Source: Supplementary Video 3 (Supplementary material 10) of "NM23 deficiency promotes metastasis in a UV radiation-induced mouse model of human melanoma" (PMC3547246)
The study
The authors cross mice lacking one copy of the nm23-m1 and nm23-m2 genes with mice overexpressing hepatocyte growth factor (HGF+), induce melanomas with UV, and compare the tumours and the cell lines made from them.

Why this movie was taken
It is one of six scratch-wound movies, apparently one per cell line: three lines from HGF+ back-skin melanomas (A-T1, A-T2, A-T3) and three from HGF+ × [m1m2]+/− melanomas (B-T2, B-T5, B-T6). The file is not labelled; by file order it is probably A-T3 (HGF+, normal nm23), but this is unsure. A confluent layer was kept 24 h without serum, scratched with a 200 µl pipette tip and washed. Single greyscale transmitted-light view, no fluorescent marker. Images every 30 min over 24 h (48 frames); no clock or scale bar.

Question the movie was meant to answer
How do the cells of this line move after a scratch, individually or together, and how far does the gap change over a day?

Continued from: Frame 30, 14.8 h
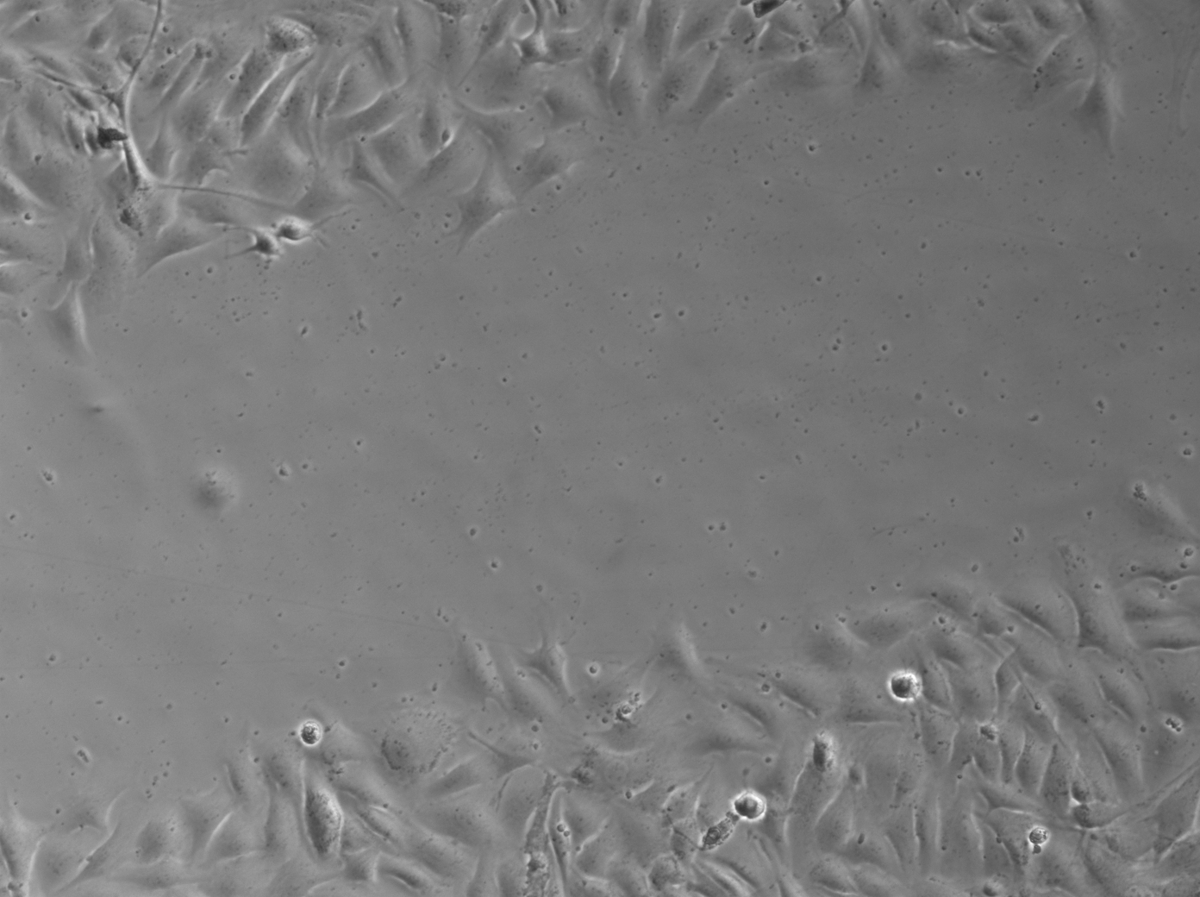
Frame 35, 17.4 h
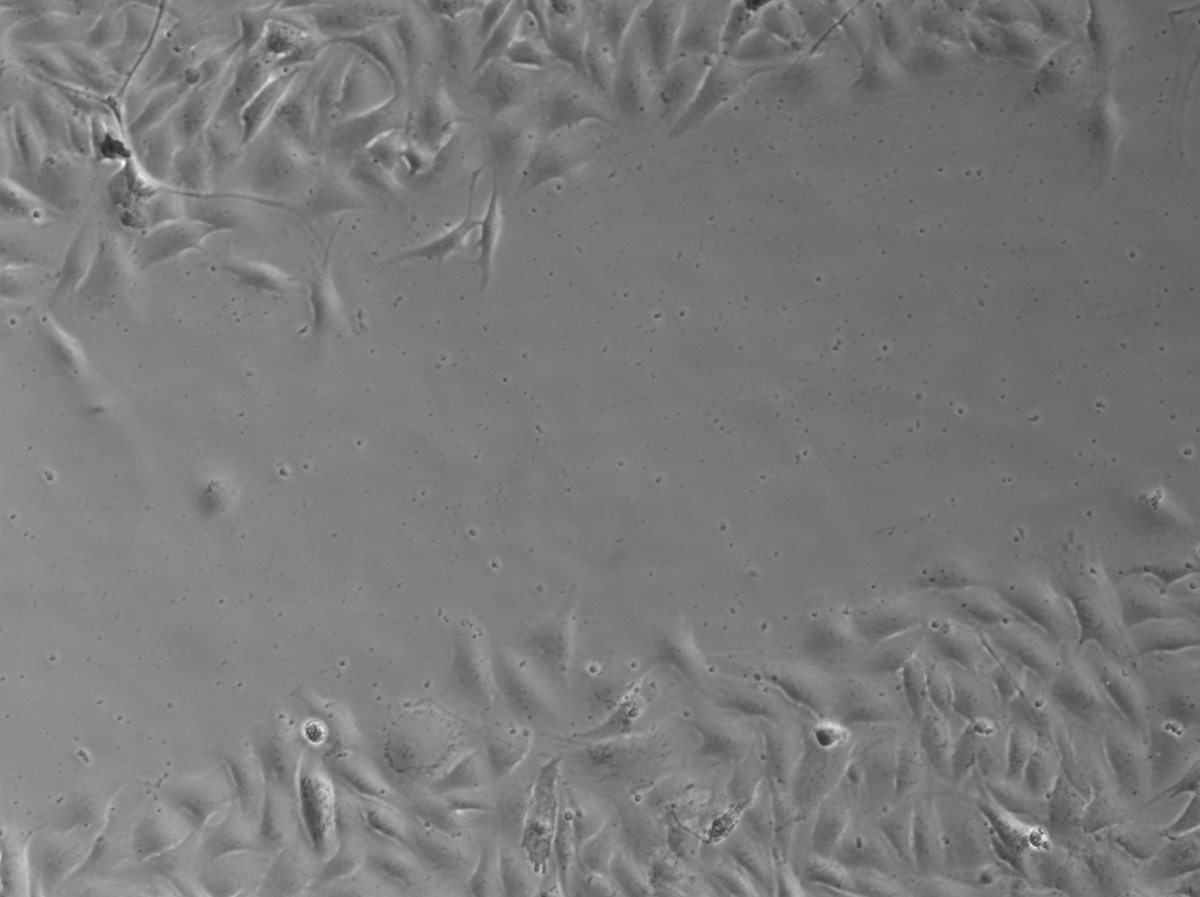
Newly divided cells now make several of the clearest advances into the gap. The upper-edge daughters seen at 14.8 h flatten by 15.3 h, still apparently linked by thin processes, and then crawl outward. By 17.4 h one points into the gap, while its sister lies more nearly along the margin. The leader trails short processes of its own, and its rear also meets the tip of a long, thin strand that runs back to a dark, granular cell. That strand was there before the division, so most of it is not this daughter's tail; she has probably attached to another cell's process and is drawing it outward. My guess that this division would mainly extend the edge sideways was wrong: division orientation did not fix the daughters' later direction.

A star-shaped front cell farther along rounds by 15.8 h, becomes two bodies by 16.3 h and forms two spindles by 17.4 h, one aimed into the gap. Rebuilding adhesions from scratch probably lets daughters reset their polarity toward free substrate, although crowding behind them could also steer them. At the near end of the upper margin, the spindle born in the 11.2 h division pulls away from its neighbours by 17.4 h.

Division is not essential for advance: at the far end of the upper margin, a spindle that has not rounded in view keeps pushing outward. The lower sheet also keeps dividing, but its front gains only about half as much ground as the upper one and sends out no breakaway cells.

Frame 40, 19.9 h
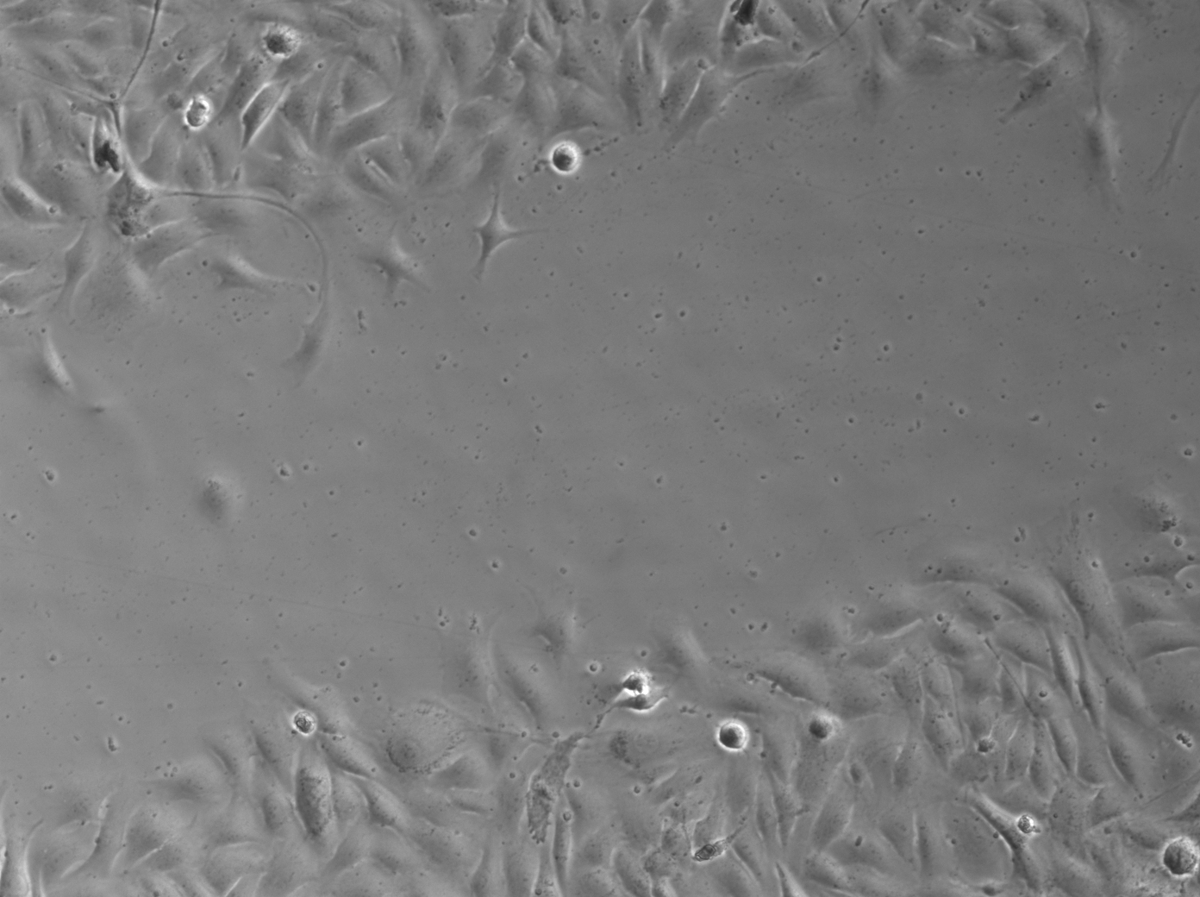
Newly divided cells at the upper front can escape their neighbours but do not reliably hold a direction. The leading daughter of the 14.8 h division advances until about 18.9 h, then slows. Behind her, the long strand from the dark, granular cell is now drawn into a smooth arc that ends at her rear, so she may be held back by another cell's process, although loss of her own polarity could also stop her. The two spindles from the star-shaped cell stay joined by a fine strand at 18.4 h, part by 18.9 h and become star-shaped, with several competing points. Losing that link may have released tension that kept them elongated. This weakens my idea that division resets polarity toward free substrate, since neither daughter now has one dominant front.

Division remains brisk: several cells in both sheets round and flatten again within about an hour, one upper-sheet cell as a pair. At 19.9 h, new round cells include one at the upper edge with retraction fibres, probably in mitosis. In the lower sheet, a granular cell stretches, then draws into a bright, two-lobed body, either dividing or contracting. The lone cell stays put, and the gap, though still wide, is now about a third narrower than at the start.

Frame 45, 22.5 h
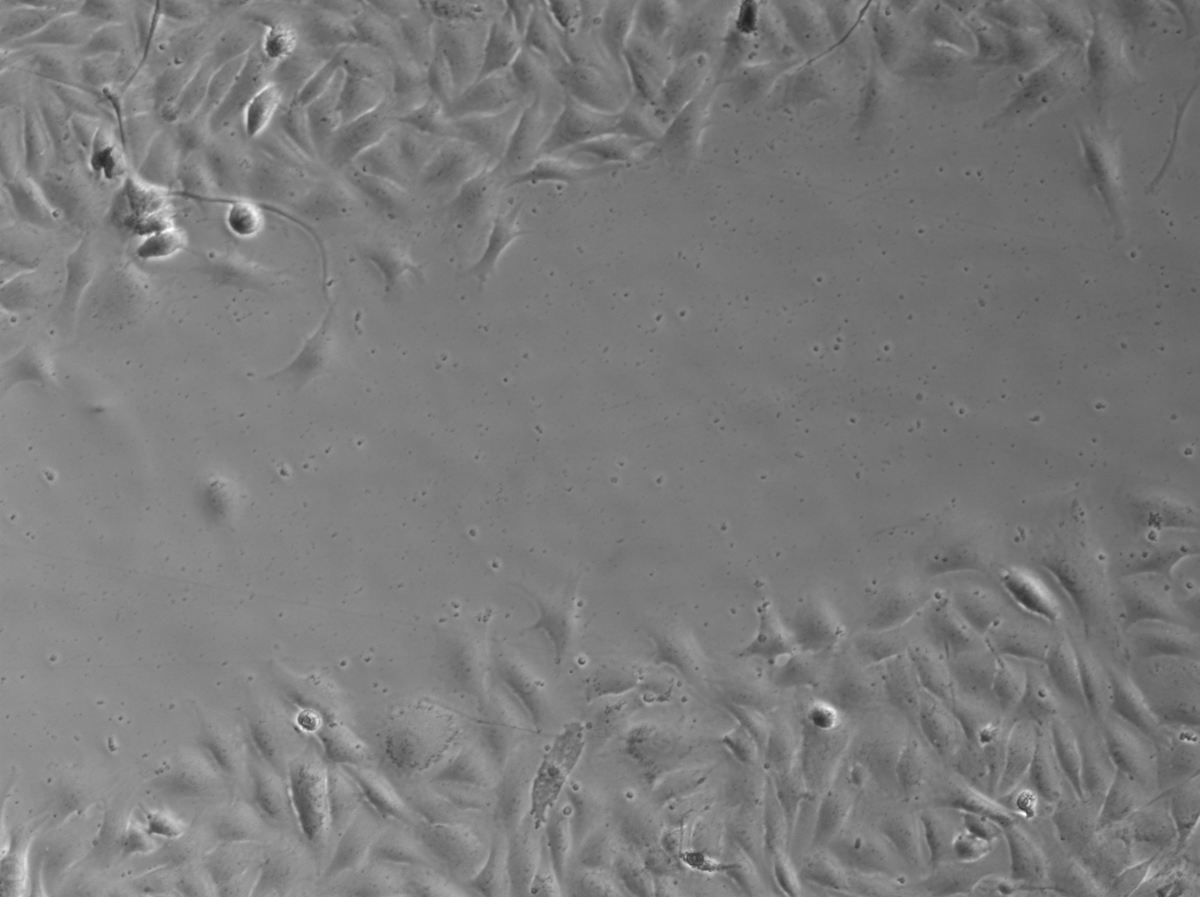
Division and slow closure continue side by side late in the day. The round upper-edge cell forms two spiky bodies by 20.4 h, confirming mitosis, and by 22.5 h the daughters lie as spindles along the border rather than aiming into the gap. In the lower sheet, a cell that was round at 19.9 h is paired by 20.4 h, and a lower-front cell rounds at 20.9 h, pairs by 21.4 h and gives star-shaped products by 22.5 h. Deeper in that sheet, another is round at 21.4 h, paired at 22.0 h and flattening at 22.5 h. The two-lobed body also flattens, so its contraction was not lethal, though division remains unproven.

Polarity stays unstable: one star-shaped upper cell becomes a spindle by 21.4 h, while its sister keeps several points. The daughter at the end of the long strand broadens and turns her front sideways, scarcely advancing, as expected if the strand tethers her. The spindle born in the 11.2 h division has stopped too and spreads sideways, although no strand holds it, so a tether is not needed to stall a cell. At the far upper margin, an undivided spindle edges outward. The lone cell is unmoved, and the gap is down to roughly two thirds of its starting width.

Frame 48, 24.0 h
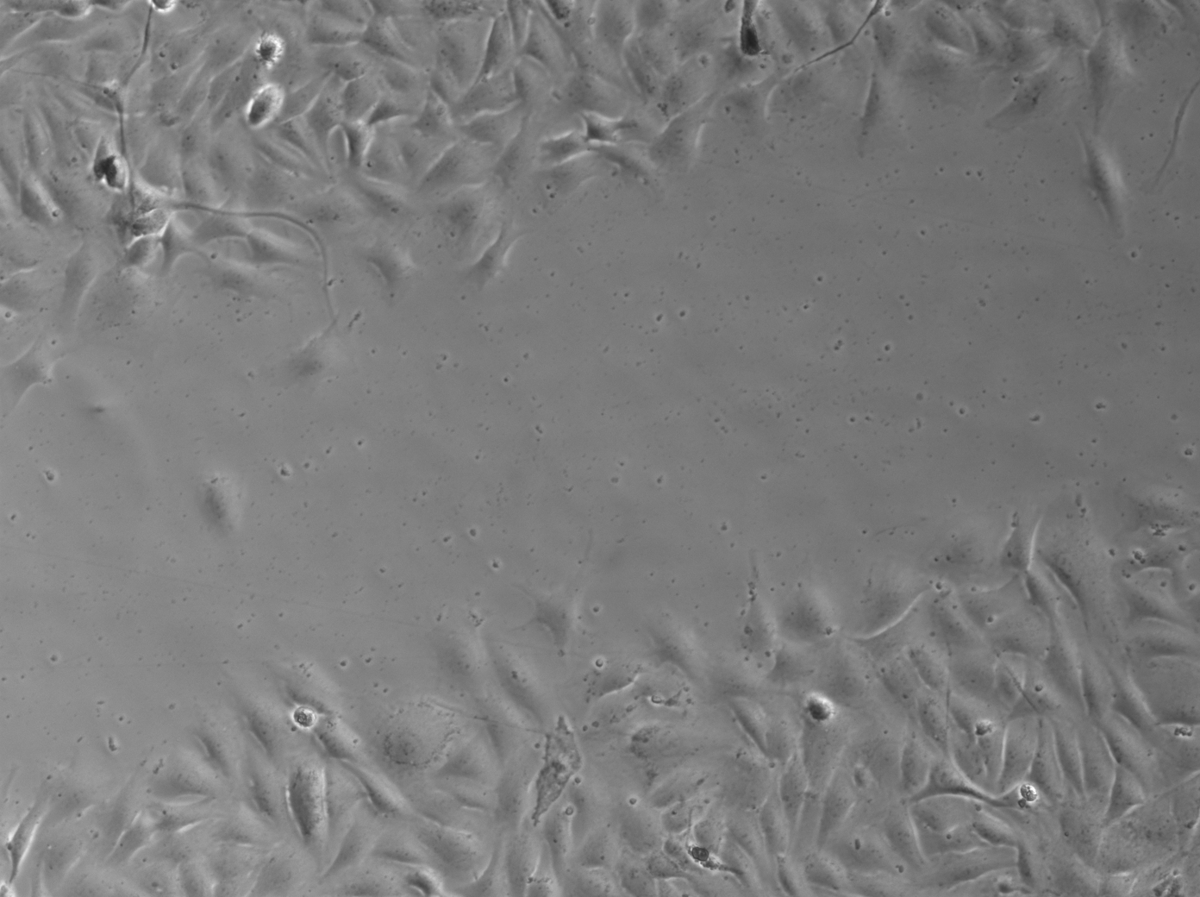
The day ends with cells still dividing briskly and the gap a third to two fifths narrower than at the scratch, but open everywhere in view. Two upper-sheet cells round by 23.0 h, and each gives two spiky bodies by 23.5 h that are spreading at 24.0 h. A round cell and a nearby pair at the upper margin also flatten, the round cell into two spindles. A contracted lower-front cell becomes two bodies at 23.0 h, and its products elongate, one pointing into the gap. Several other round cells do not change, so rounding alone does not prove mitosis.

One star-shaped lower-front cell narrows and extends a long process into the gap, but the daughter at the end of the long strand broadens in place, still joined to it, and the lone cell stays put. Over the day both sheets have moved in slowly and by similar amounts while staying densely populated. The few cells that broke away did so individually and with little persistence, probably limited by unstable polarity and, in one case, perhaps by a tether. My notes leaned too heavily on failed starvation: whether serum returned after scratching is not stated. This movie alone cannot show what nm23 contributes.

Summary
These melanoma cells form two dense, overlapping sheets that close in slowly on a scratch through protrusion, crawling and division. Closure is quickest in the first five hours (about 14% of the gap), as edge cells spread lamellae and pointed processes, then runs more slowly but steadily to the end. Both fronts advance by similar amounts, and the sheets stay densely populated. From 1.0 h on, cells in both sheets round up, split and usually respread within one to two hours, so their adhesions and cortex recover quickly. Some daughters turn toward the open substrate: products of upper-edge divisions at 11.2, 14.8 and 16.3 h lead into the gap by 17.4 h, but by 19.9–22.5 h they slow, turn or grow competing points. A spindle at the far upper margin, never seen to round, also advances. New cells probably supply part of the expansion, and crawling and spreading the rest.

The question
The movie answers this largely. The lower sheet stays continuous as it advances, closer to loose sheet expansion than to scattering, whereas a few upper-edge cells leave singly; neither forms a smooth, coordinated front. The gap narrows by about a third to two fifths over the day (33–42%, depending on where the thin edge is drawn). This is slightly underestimated, because part of the upper margin starts outside the view. Without a scale bar I cannot give a speed. Division is frequent, so the narrowing is not a pure measure of migration. In the five companion movies, one gap closes about as little as this one, one closes by roughly three fifths, and three close by about 70% to almost completely, with many more scattered cells. If file order follows line order, those three are the nm23-deficient lines, but the files are unlabelled and starting gaps and densities differ, so this only suggests an nm23 effect.

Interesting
1. Cells keep dividing after a day of starvation, both at the edge and deeper in. This could reflect growth signalling that persists without serum, or serum restored after the scratch. I am confident of the divisions, not the cause. EdU labelling in defined medium, with and without a Met inhibitor, would test the cause; blocking proliferation would show how much division contributes to closure.

2. An upper-edge daughter leads, then stalls at the end of a long strand (17.4–24.0 h). The strand is not simply her tail: it already runs from a dark, granular cell at 0 h, long before she is born, and she draws its tip outward. It is probably that cell's process acting as a tether, or a foreign fibre. A sister-free spindle from the 11.2 h division stalls without any strand, so the tether may not be the cause. Membrane and actin labels, followed by laser cutting, would test this.

3. A large, flat cell in the lower sheet creeps only about half its own width, less than half as far as the front beside it, which passes it. It may be senescent or polyploid; its sluggishness is clear, the cause is a guess. β-galactosidase staining and DNA content would test this.

